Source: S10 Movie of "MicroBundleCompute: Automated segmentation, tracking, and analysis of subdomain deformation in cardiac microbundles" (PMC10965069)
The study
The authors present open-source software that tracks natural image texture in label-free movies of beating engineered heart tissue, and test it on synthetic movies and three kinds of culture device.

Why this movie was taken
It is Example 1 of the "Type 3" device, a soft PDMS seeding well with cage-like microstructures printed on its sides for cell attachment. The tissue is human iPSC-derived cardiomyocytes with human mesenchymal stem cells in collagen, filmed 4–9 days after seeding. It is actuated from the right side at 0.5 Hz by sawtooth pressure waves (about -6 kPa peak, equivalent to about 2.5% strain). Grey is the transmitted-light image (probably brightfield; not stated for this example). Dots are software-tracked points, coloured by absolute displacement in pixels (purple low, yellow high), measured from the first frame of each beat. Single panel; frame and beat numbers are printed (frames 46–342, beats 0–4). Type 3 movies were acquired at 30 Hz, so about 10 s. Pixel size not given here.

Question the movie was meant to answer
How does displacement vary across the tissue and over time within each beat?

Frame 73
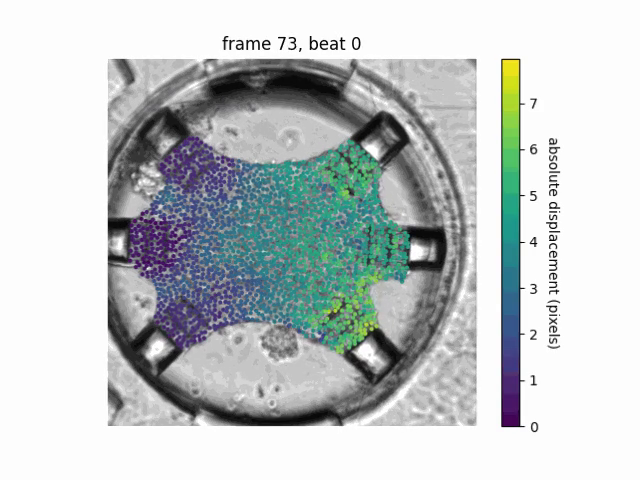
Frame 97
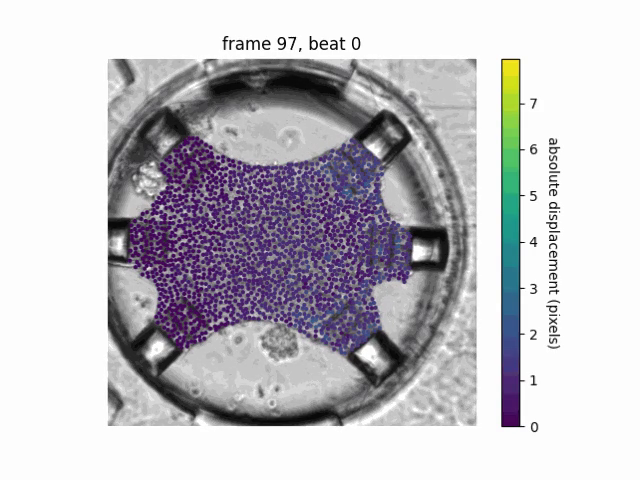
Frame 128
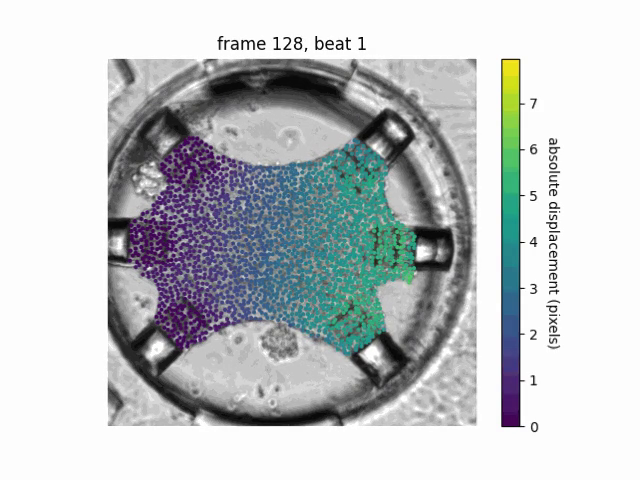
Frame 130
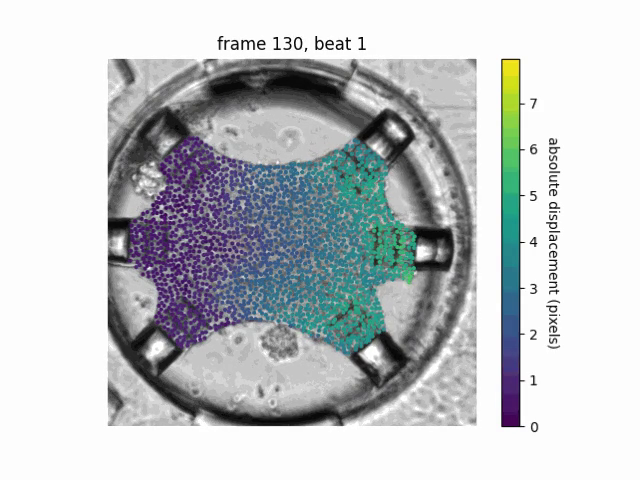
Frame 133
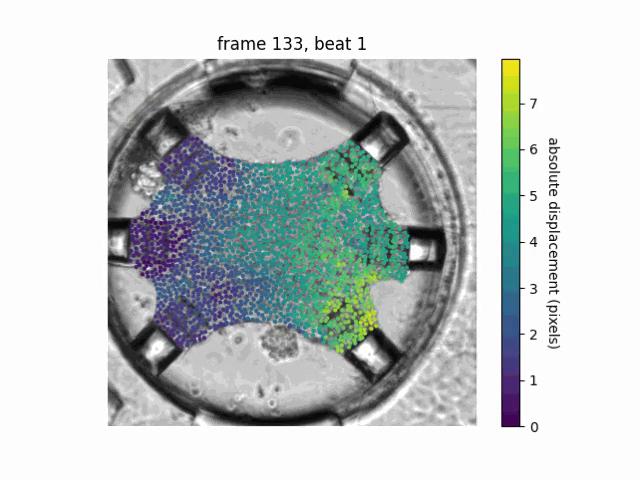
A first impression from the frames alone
The sheet twitches about every 58 frames against a 60-frame actuator and drifts through the pressure cycle with no visible entrainment. Seen: twitch onsets near clock frames 71, 129, 187, 245 and 303, wall releases near 71, 131, 191, 251 and 311. The lead grows by about two frames per cycle, from none to about eight, with no visible slowing. The background describes actuated tissue and does not mention an independent rhythm. Inference: a spontaneous pacemaker near 1.93 s probably runs beside the actuator. A trigger at fixed stretch or at release should hold a fixed phase. What is unusual is that a roughly 3% rate mismatch, which should be easy to entrain, is not visibly corrected. Weak phase pulling, or capture at a phase not reached here, remains possible in only five cycles.

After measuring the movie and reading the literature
Actuated heart tissue keeps its own beat
In one sheet of lab-grown human heart tissue that is stretched and let go every 2.0 seconds, five of five twitches follow a separate rhythm of about 1.94 seconds, so the beat slides from starting with the release to starting about a quarter of a second before it.

What could not be tested comes first: this tissue's rate with the pump off, its calcium or voltage, and most actuator phases. A pacemaker is therefore inferred. The count is five twitches, in one tissue and one recording.

The sheet is stretched slowly from the right and let go every two seconds. The left lobes barely move during the ramp, but are pulled inward by a twitch-like motion beginning at clock frames 71, 129, 187, 245 and 303: four of four intervals are 58 frames, while the wall is released every 60.0. Different signals put the period at 58.0-58.2. In four of four later cycles the lobes have clearly risen before release, and a 58-frame clock aligns the twitches several times better than a 60-frame one. Posts in the grey image, without dots, agree, as does the strain rendering of the same recording. A beat triggered by release or by a fixed stretch is rejected.

The upper and lower lobes twitch alike wherever release falls. The middle-left lobe does not: its pull grows from about 0.7 to 1.0 pixel as release comes later, so the release is felt across the sheet. The moving wall stalls at twitch onset in four of four later cycles. An uncaptured spontaneous beat fits best. Three of three unactuated tissues also beat, and the authors say none is electrically paced.

The claim that missing entrainment is unusual is not supported. Release arrived within about 270 ms of onset in five of five cycles, when tissue is probably refractory (inference), and only about an eighth of the phase cycle was visited. Published mechanical pacing took about 15 minutes, and theory predicts drift under weak drive. Simulation says that a 20% per-cycle correction would have been seen, but 5% would usually be missed; a constant shift of the period is invisible. Reports that release can speed beating in murine cultures warn against a general insensitivity.

The paper does not discuss the drift. Fig 1 shows the sheet only. Fig 5 and Fig S2_3 plot beat 0, the one cycle of five where twitch and release coincide, so the strain drop there mixes contraction and recoil. Beat labels are spaced nearer the actuator than the tissue. The useful result is a caution for this example: its total displacement does not separate tissue beats from actuation.

Decisive test: pump-off rate, then at least 30 actuated cycles with calcium or voltage imaging.

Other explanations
1. Beat triggered by release or at a fixed stretch. Predicts 60-frame intervals and fixed phase. For: the first twitch starts on the release frame. Against: 4 of 4 later onsets precede release by a growing 2-8 frames. Under 3%.
2. Passive or pump motion at a second frequency. For: no calcium or voltage record. Against: twitch-like shape, left posts pulled inward, wall stalled with it, in a device driven at 60.0 frames. About 3%.
3. Tracking or display artefact. Against: grey-image posts and cages agree in two renderings; no duplicate frames. About 1%.
4. Weak phase pulling, or capture at phases not reached. For: pull of 5% per cycle or less would usually be missed. Against: none visible, curvature -0.053±0.040 and +0.035±0.027 frames/cycle^2, of opposite sign. About 20%, compatible with the main explanation.
5. The actuator has already shifted the period to 58 by a constant amount. Not testable without the pump-off rate; a real possibility, no probability from data.

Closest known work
Nearest opened: PMC5797104, Cohen & Safran, theory compared with Nitsan et al. (Nitsan not opened). Same: spontaneous beating beside a periodic mechanical drive, with quasi-linear phase drift when coupling is below threshold. Differs: isolated neonatal cells and a local probe, about 15 min to pace. Left as new: one human multicellular sheet, edge-stretched at 3% detuning, drifting for five cycles.
PMC9541716 (opened at passages): stretch and release each transiently raise beat rate in murine cultures, variably; single 5% steps, not a near-resonant drive. It argues that release can affect rate, so it counts against a general insensitivity.
PMC6058596 (opened at passages): load timing matters and the effect takes 10-20 min; electrically stimulated.
PMC10528042 (opened at passages): cyclic stretch and beat rate over days, no beat-to-stretch phase in passages read.
PMC6481729 (opened at passages): stretch deliberately synchronised with electrical pacing.
PMC12900431 (search abstract only): optogenetic phase-response curves in hiPSC-CM spheroids.

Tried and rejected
First script failed on a software argument. Back-extrapolated onsets for the middle-left lobe, left post and upper-left post jitter by 1-3 frames (intervals 55.3-60.5), and threshold onsets of those posts give 57-59; I used the cleaner signals for the period but report both. My earlier statement that twitch shape is unchanged was too wide: it holds for upper and lower lobes, not the middle-left lobe. My earlier statement that the next interval is unchanged within half a frame was also too wide: only a trend with phase can be tested. Curvature of the drift was sought and not resolved; power was then simulated. A steadier rhythm caused by the actuator was considered and dropped: unactuated tissues are also fairly regular in 2 of 3 movies. Recovering the unseen cycle before clock 46 from the midpoint rule suggests a peak near 18, consistent with an uncaptured beat, but it is extrapolation with rounding error.

